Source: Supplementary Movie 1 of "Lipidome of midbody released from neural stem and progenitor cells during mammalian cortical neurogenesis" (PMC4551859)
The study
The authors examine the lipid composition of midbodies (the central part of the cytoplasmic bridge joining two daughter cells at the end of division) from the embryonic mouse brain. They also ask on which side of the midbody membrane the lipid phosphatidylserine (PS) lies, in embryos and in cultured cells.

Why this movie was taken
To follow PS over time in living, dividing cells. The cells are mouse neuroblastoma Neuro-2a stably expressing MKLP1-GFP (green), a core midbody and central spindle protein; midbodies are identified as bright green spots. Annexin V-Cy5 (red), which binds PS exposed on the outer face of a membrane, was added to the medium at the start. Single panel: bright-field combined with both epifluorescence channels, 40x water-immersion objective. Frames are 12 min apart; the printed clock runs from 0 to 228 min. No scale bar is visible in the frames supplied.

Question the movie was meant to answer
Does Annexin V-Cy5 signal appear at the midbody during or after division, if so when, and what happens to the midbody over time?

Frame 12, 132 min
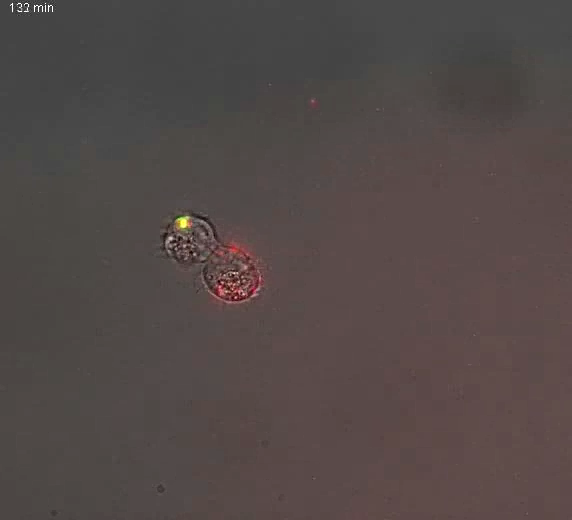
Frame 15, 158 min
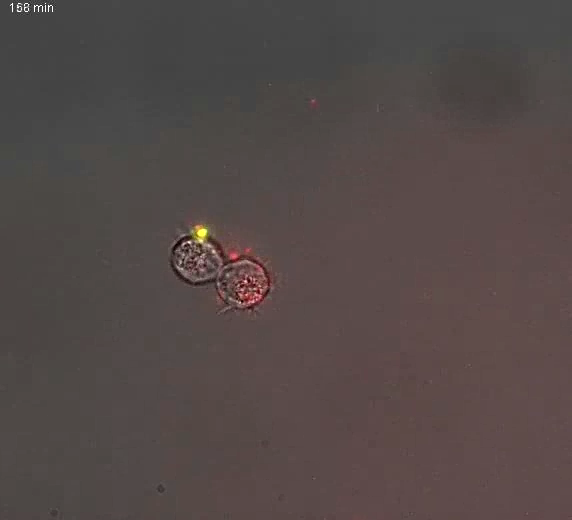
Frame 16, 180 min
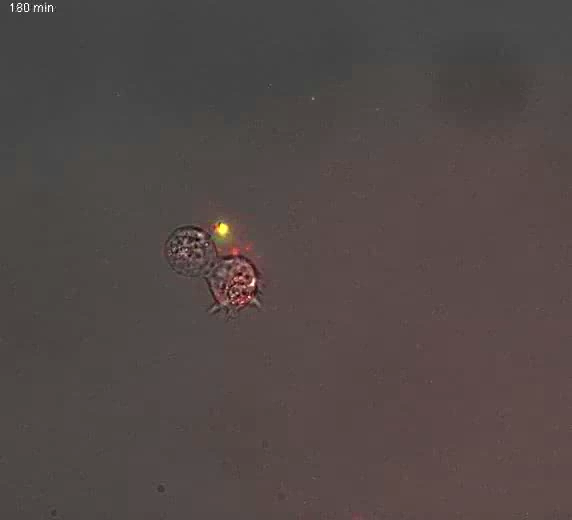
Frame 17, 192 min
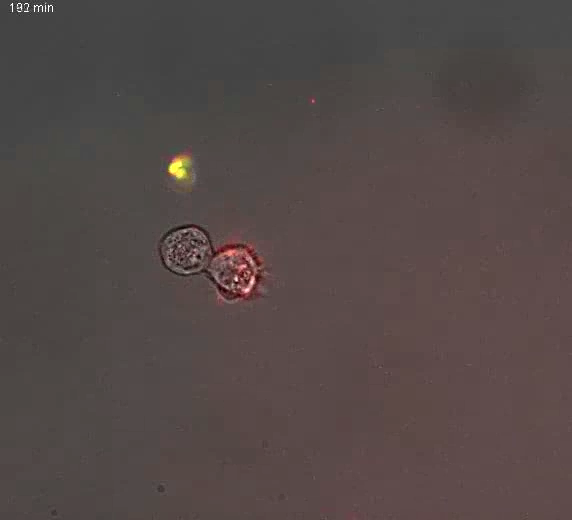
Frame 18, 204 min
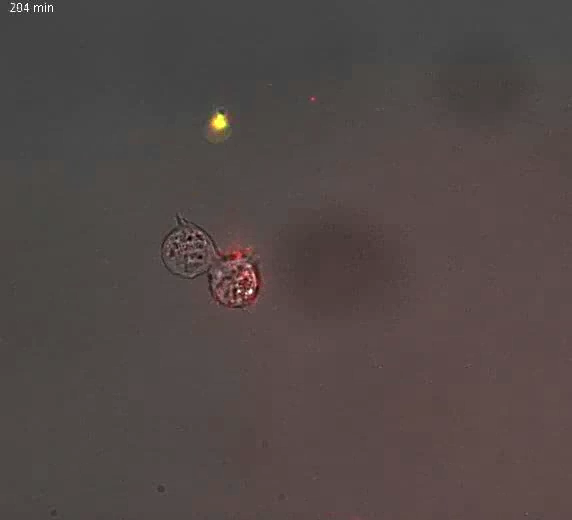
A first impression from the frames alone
A PS-positive remnant is held by the sister and then released, not engulfed; the probe may contribute. Seen in frames: from frame 13 to 15 the remnant stays at about the same side of the sister as she shifts, so it seems attached. By frame 16 it has moved round and off her edge, and by frame 17 it is away. Established knowledge: externalised PS is a recognition signal for engulfment, and bound Annexin V can mask PS from its receptors. Inference: the sister may have recognised but not internalised it, or Annexin V in the medium may have biased the remnant toward shedding. The measured fate might not be the natural one.

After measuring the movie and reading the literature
Midbody remnant clings to daughter, then drifts away
In the one neuroblastoma division filmed, the leftover midbody, labelled by a phosphatidylserine probe, sits at one daughter's edge for at least 36 minutes and then drifts off without visibly being swallowed; the authors already report this, and nothing in the movie shows whether the probe had any effect.

No test of cause could be run: one division, no probe-free movie, no tether marker. What follows is one remnant in one movie.

After division a cell's leftover midbody can stay with a daughter, be swallowed, or be shed. Here it is held and then shed, as the first reader said. At 120 min the GFP spot is at the junction and mostly green; at 132 min it lies over one daughter, the dim one in Annexin V, and is yellow. Integrated GFP is continuous across that gap, so it is very probably the same body. In 4 of 4 frames from 132 to 168 min it is on or at her rim, and 39 px or more from the other daughter. At 180 min it has swung round to a gap of about 6 px; by 192 min the gap is 45 px and growing. Static specks exclude stage drift. Contact lasts at least 36 min; 180 min could be full release or a loose tether. No engulfment is seen, but the body is missing at 228 min, so its final fate is unknown.

One measurement weakens 'attached'. Relative to the sister the remnant still moves 7-15 px per interval, and in 1 of 3 intervals it follows the other daughter better. Staying at her rim supports retention; strict co-movement does not.

The interpretation is untested. Contact and exposed PS coincide, which does not show that PS holds the remnant or that she recognised it. A stalk is a real alternative: the same line shows a remnant on a tubulin stalk (Supp Fig 2B). Tetherin is another.

Bias by Annexin V is reasonable but unsupported. In HeLa another PS-binding protein reduced binding and internalisation of purified midbodies, yet that predicts weaker attachment, while here contact lasted with the probe bound. The source cites about half of Neuro-2a midbodies being released, and cells given the probe for only 10 min already had about 90% of 137 released remnants positive; most were probably shed before labelling. So shedding probably does not require the probe; a change in its frequency or timing is not excluded.

The source paper reports and prints the event, with appearance at 132 min and release at 180 min, and discusses who engulfs such remnants. In the passages I read it does not raise the probe caveat. That caveat is a sensible control, not a discovery; scoring dwell time and fate in many probe-free divisions would settle it.

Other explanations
(1) Annexin V masking PS materially favoured shedding: about 0.12. FOR: red signal throughout contact; a PS-binding MFG-E8 fragment lowers binding and internalisation of purified midbodies in HeLa. AGAINST: in that work binding itself fell, so masking does not specifically predict 'held but not engulfed'; contact lasted at least 36 min with probe bound; dilute probe (1:5000). Untested. 
(2) Sister recognised PS but failed to internalise: about 0.15, overlaps the best explanation. No cup is visible; frame 12 overlap is a projection. Untested. 
(3) Protein tether such as tetherin (midbody remnants, cited in PMC12712889): open, untested in these cells. 
(4) Chance lingering without attachment: about 0.1. FOR: incomplete co-movement. AGAINST: 4 of 4 frames at the rim, whereas 3 of 3 intervals ending in frames 17-19 moved it 52-76 px. 
(5) A different PS-positive GFP particle landed between frames 11 and 12: about 0.07. AGAINST: integrated GFP 18061 to 20991, no second body; the 12-min gap does not exclude it. 
(6) Drift or focus artefact: under 0.02.

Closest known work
Nearest: PMC4551859 (opened, the source), same event in the same cells; only the probe caveat is not found there. 
Nearest for the caveat: PMC6639393 (opened): post-abscission midbodies expose PS; GST-PS-BD from MFG-E8 and RGD peptide reduce binding and internalisation in HeLa. Same masking logic; differs in PS binder, cells, and in feeding purified midbodies. 
PMC7994562 (opened, passages): SW620 midbodies between cells Annexin V negative, Annexin V/MKLP1-positive structures; restates that PS is needed for engulfment. 
PMC12712889 (opened, passages): cites tetherin retention of remnants (Presle 2021, not opened). 
PMC9603694 (opened, passages): review; thin tethers to remnants in MDCK; release and engulfment vary with cell type. 
PMC10952257, PMC5522091 (search hits only): Annexin V blocks PS-dependent uptake by microglia or macrophages. 
Ettinger 2011, Chai 2012: not in the open collection. Crowell 2014 not found. 
Left as new: only the untested suggestion that Annexin V changes remnant fate in live Neuro-2a.

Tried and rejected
First drift check used the wrong box for the red speck and failed; repeated on the right speck and on a dark speck, which excluded drift. Co-movement as proof of attachment: rejected as decisive, because in 1 of 3 intervals the remnant follows the other daughter better and in another the two differ by only 0.5 px. Stalk search in bright-field, green and red: none seen, weak negative without a positive control. Red intensity as PS amount: rejected, saturated. Final fate: unknown, absent at frame 20 although steady motion would leave it in the field. First script failed on import. No paper found testing Annexin V on midbody fate.

